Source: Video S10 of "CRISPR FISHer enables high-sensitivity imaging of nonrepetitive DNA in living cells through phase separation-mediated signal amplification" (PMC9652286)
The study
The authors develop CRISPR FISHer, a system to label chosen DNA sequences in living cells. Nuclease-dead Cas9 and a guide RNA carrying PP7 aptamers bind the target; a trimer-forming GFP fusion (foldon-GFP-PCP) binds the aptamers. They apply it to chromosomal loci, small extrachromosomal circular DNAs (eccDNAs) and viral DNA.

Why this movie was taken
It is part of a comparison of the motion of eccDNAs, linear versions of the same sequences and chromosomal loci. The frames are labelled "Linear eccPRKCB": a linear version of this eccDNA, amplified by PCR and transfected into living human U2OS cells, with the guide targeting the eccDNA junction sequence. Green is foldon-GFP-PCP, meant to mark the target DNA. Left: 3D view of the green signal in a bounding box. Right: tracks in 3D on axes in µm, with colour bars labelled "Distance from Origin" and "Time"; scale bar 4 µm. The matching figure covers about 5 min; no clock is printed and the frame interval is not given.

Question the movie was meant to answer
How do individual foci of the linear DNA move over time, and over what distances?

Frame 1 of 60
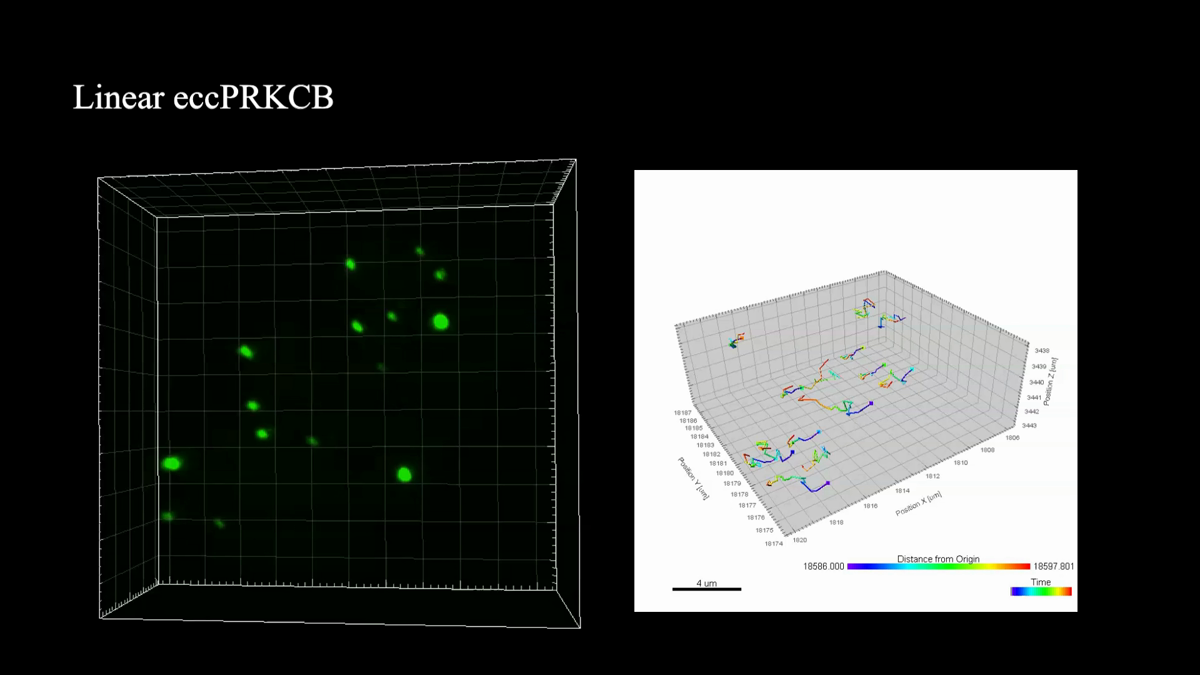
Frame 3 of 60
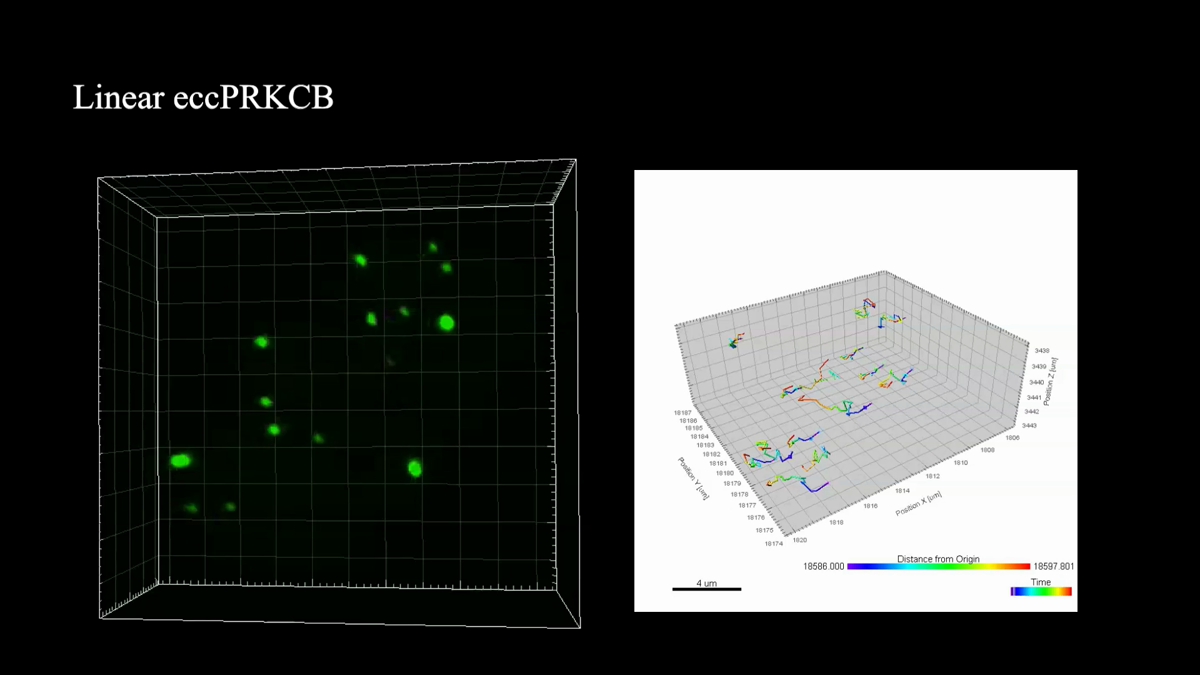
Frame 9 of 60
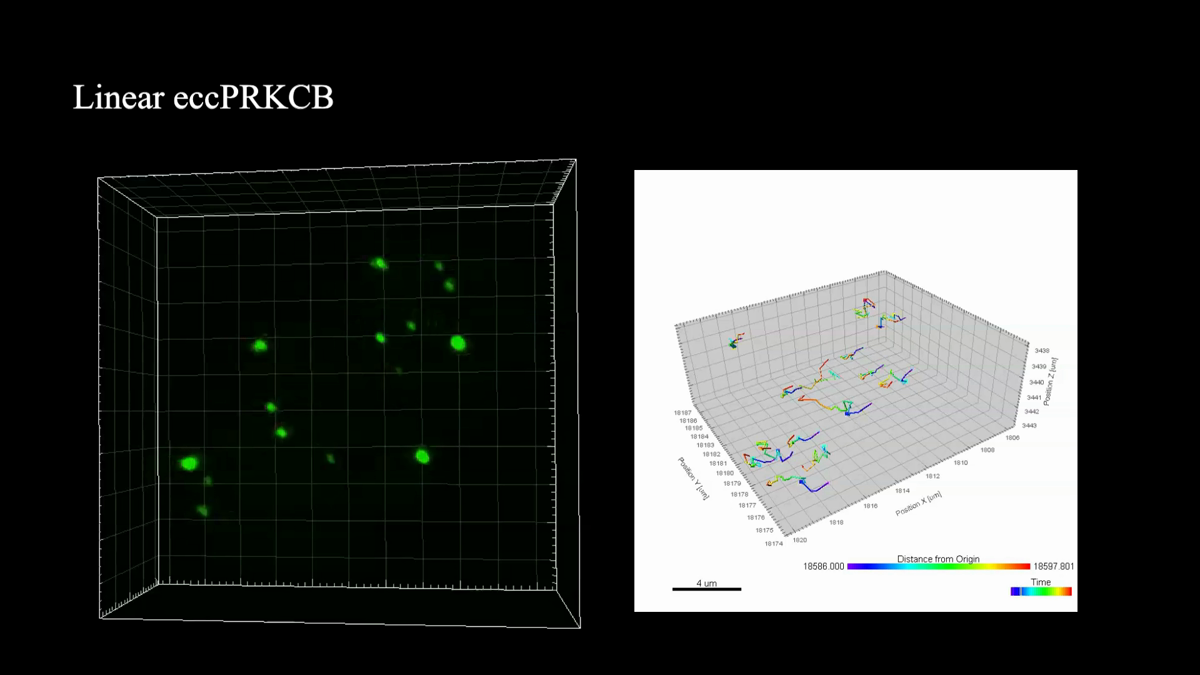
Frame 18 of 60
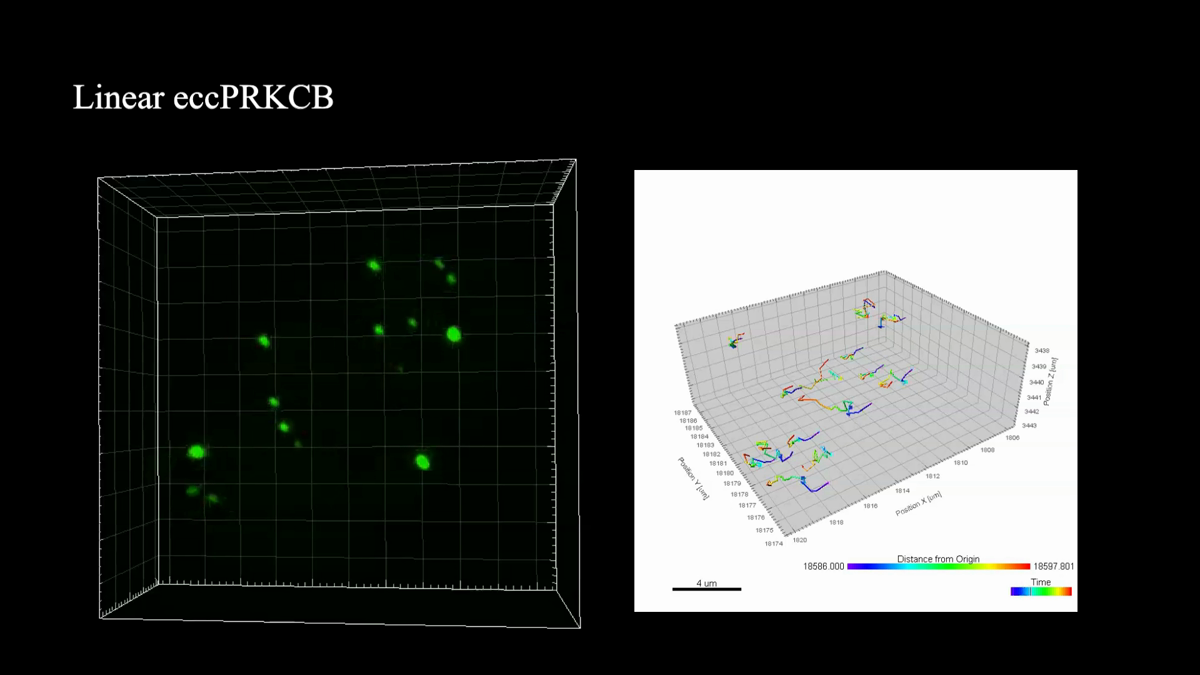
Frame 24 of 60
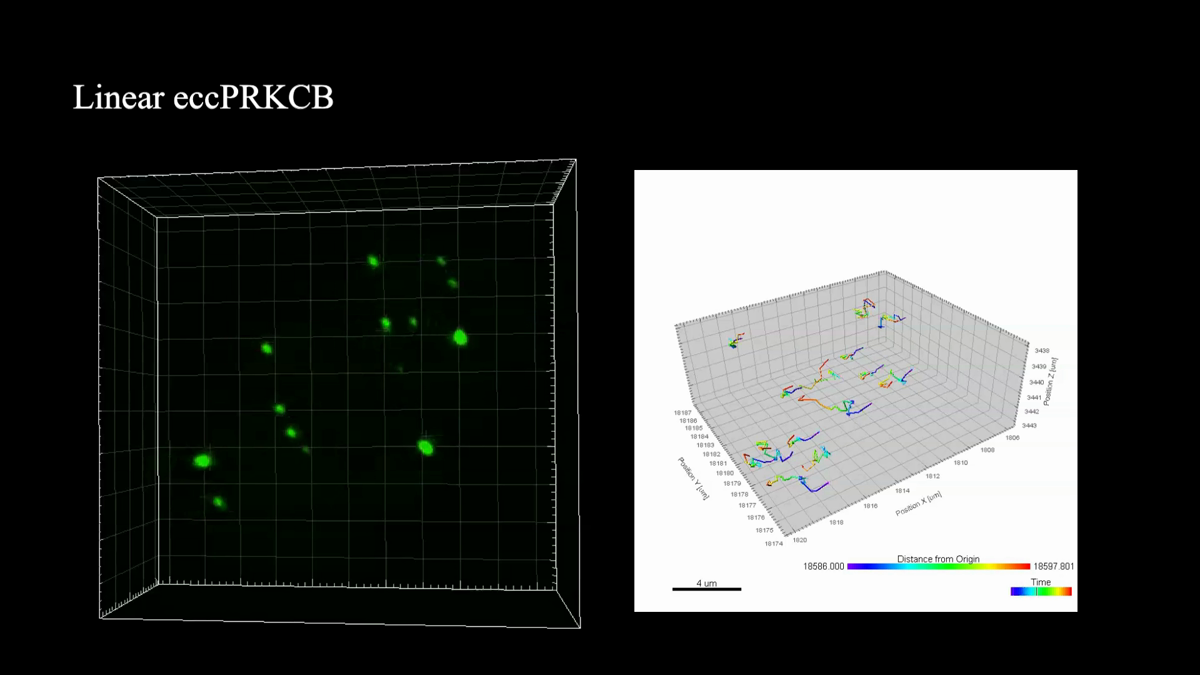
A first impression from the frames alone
The set of foci shortens along one axis about a nearly still midline, while its width stays the same. Seen, by eye from the close-ups: between frames 1 and 57 the upper foci and the large upper right focus shift downward. The large left, large lower right and lower left foci shift upward. Foci at mid-height hardly change height. The vertical spread falls by very roughly 15%, yet the horizontal gap between the large left and large upper right foci is almost unchanged. The large upper right and lower right foci approach by about a quarter of their spacing, mostly by frame 9. The roaming dim focus is the clear exception. The notes spoke of uneven drift or deformation; this graded pattern is more specific. Inference: the nucleus may be compressed along one axis or tilting in depth. Some of the apparent individual DNA motion would then be strain of the surrounding chromatin, which subtracting a uniform drift would not remove.

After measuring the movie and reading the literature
DNA spots close up along one axis
In one human cell, nine steadily tracked glowing spots on transfected linear DNA drifted about a micrometre together and closed up by roughly a fifth along one direction, so part of their net travel was shared; what caused this was not tested.

In one U2OS cell, foci of transfected linear eccPRKCB DNA do not move wholly independently. What was not tested comes first: the movie has no chromatin or nuclear-envelope marker, so the cause is inferred.

The movie holds about 20 distinct time points. Fifteen foci were tracked, nine of them to frame 57. They share a shift of about 20 px to the right. On top of that, the three highest of the nine move down 19-30 px, mid-height foci barely change height, and the large left and lower right foci move up 17-29 px. Displacement correlates with starting height at -0.95; the best-fit stretch is 0.72-0.74 on one axis and about 1.0 on the other. The reader's pattern is there, somewhat stronger than estimated. But by frame 9 it is one focus, the large lower right one, and after about frame 42 the axis is oblique.

Compression or tilt? The right panel shows the same foci from another angle with moving markers, so depth can be recovered. Ten foci matched in both views to about 1 px. Across the nine usable late, contraction along Y remains (-0.23, p=0.003), depth change hardly depends on Y (-0.06), and pairs lying mainly along Y lose 13-15% of their 3D distance against 5% along X. Predicting each left-out focus, a shared gradient halves the error of plain translation, while rigid rotation does worse. Tilt alone is unlikely.

Several measurements go against a uniform strain. Without u1 and the lower right focus the gradient falls to -0.10, so inward motion of two edge foci remains a serious rival. The roaming focus and the lower left foci go their own way, and foci that could not be matched were excluded from 3D. The fit also gives a doubtful expansion in depth.

The consequence is modest. Removing mean shift and gradient lowers net rms displacement from 1.48 to 0.47 um, with a flexible fit. Path length, which the paper plots, changes less: 2.0-4.4 to 1.1-4.0 um after removing translation. The data here do not challenge the paper's circular-versus-linear conclusion.

Of five other movies, one (linear eccGABRR1) has a similar gradient, p=0.01 uncorrected; linear eccBEND3 does not; circular eccPRKCB is weak; the two chromosomal movies have 4-5 loci, too few to judge.

Fig. 6h, i plot these tracks and lengths without mentioning shared motion, and searched passages show no correction. The confounder and its affine remedy date from 2004 (PMC535927). A histone marker in the same cell would decide the cause.

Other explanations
1. Independent motion that looks graded, mainly u1 and the lower right focus moving inward from opposite edges. For: removing both leaves -0.10; at frame 9 one focus makes the pattern. Against: late permutation p=0.003-0.006, and no single late focus is needed. About 28%.
2. Rigid tilt in depth seen as foreshortening. Against: 3D pairs shorten; a rigid 3D fit leaves 7.3 of 9.9 um2, the in-plane gradient 2.0. For: depth comes from screen geometry, and the absolute depth offset is ambiguous (gradients same for two solutions). About 9%.
3. Perspective or depth drift in the rendering. Against: box fixed, both axes would shrink, and triangulation models it. About 3%.
4. Scan or acquisition distortion. Not tested, no timing available; plain stage drift would give a uniform shift only. About 5%.

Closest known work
Nearest: PMC535927 (opened, passages). 4-D tracking of nuclear particles. It says cells translocate, rotate and change shape during recording, that this overlays true particle motion, and corrects it with rigid and affine transforms from a Hoechst counterstain. Same: the confounder and the remedy. Differs: vimentin bodies and microspheres, not transfected DNA. Left as new: only an example in one cell, for transfected linear DNA, with a measured gradient.
PMC12786294 (opened, passages): BRIGHT; eccBEND3 trajectories over 10 s are heterogeneous; the passages read show no deformation analysis.
PMC10022681 (opened, passages): chromosomal loci; mentions coherent nucleus-wide motion; no exogenous DNA.
PMC9225503 and PMC10786458 (not opened; abstracts): coherent motion over about 1 um; heat-driven chromatin displacement with strain maps.

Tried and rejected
A first 3D calibration with foci paired by eye failed (24 px error for uT) and was replaced by an offset search with automatic matching. uT, m1, roam and the lower left foci were left out of the 3D fit because no marker matched with small error or stable identity; this removes some of the most independent movers and may favour a smooth field. Two depth-offset solutions fit almost equally well and gave the same gradients. Tilt, perspective and uniform drift were rejected as sole causes. I expected shared motion to explain most of the path length; it does not: translation is 32% of step variance, and removing it changes paths from 2.0-4.4 to 1.1-4.0 um (8 foci, 11 usable time points), with the lower right focus unchanged at 4.0. Path length after removing the gradient was not computed.

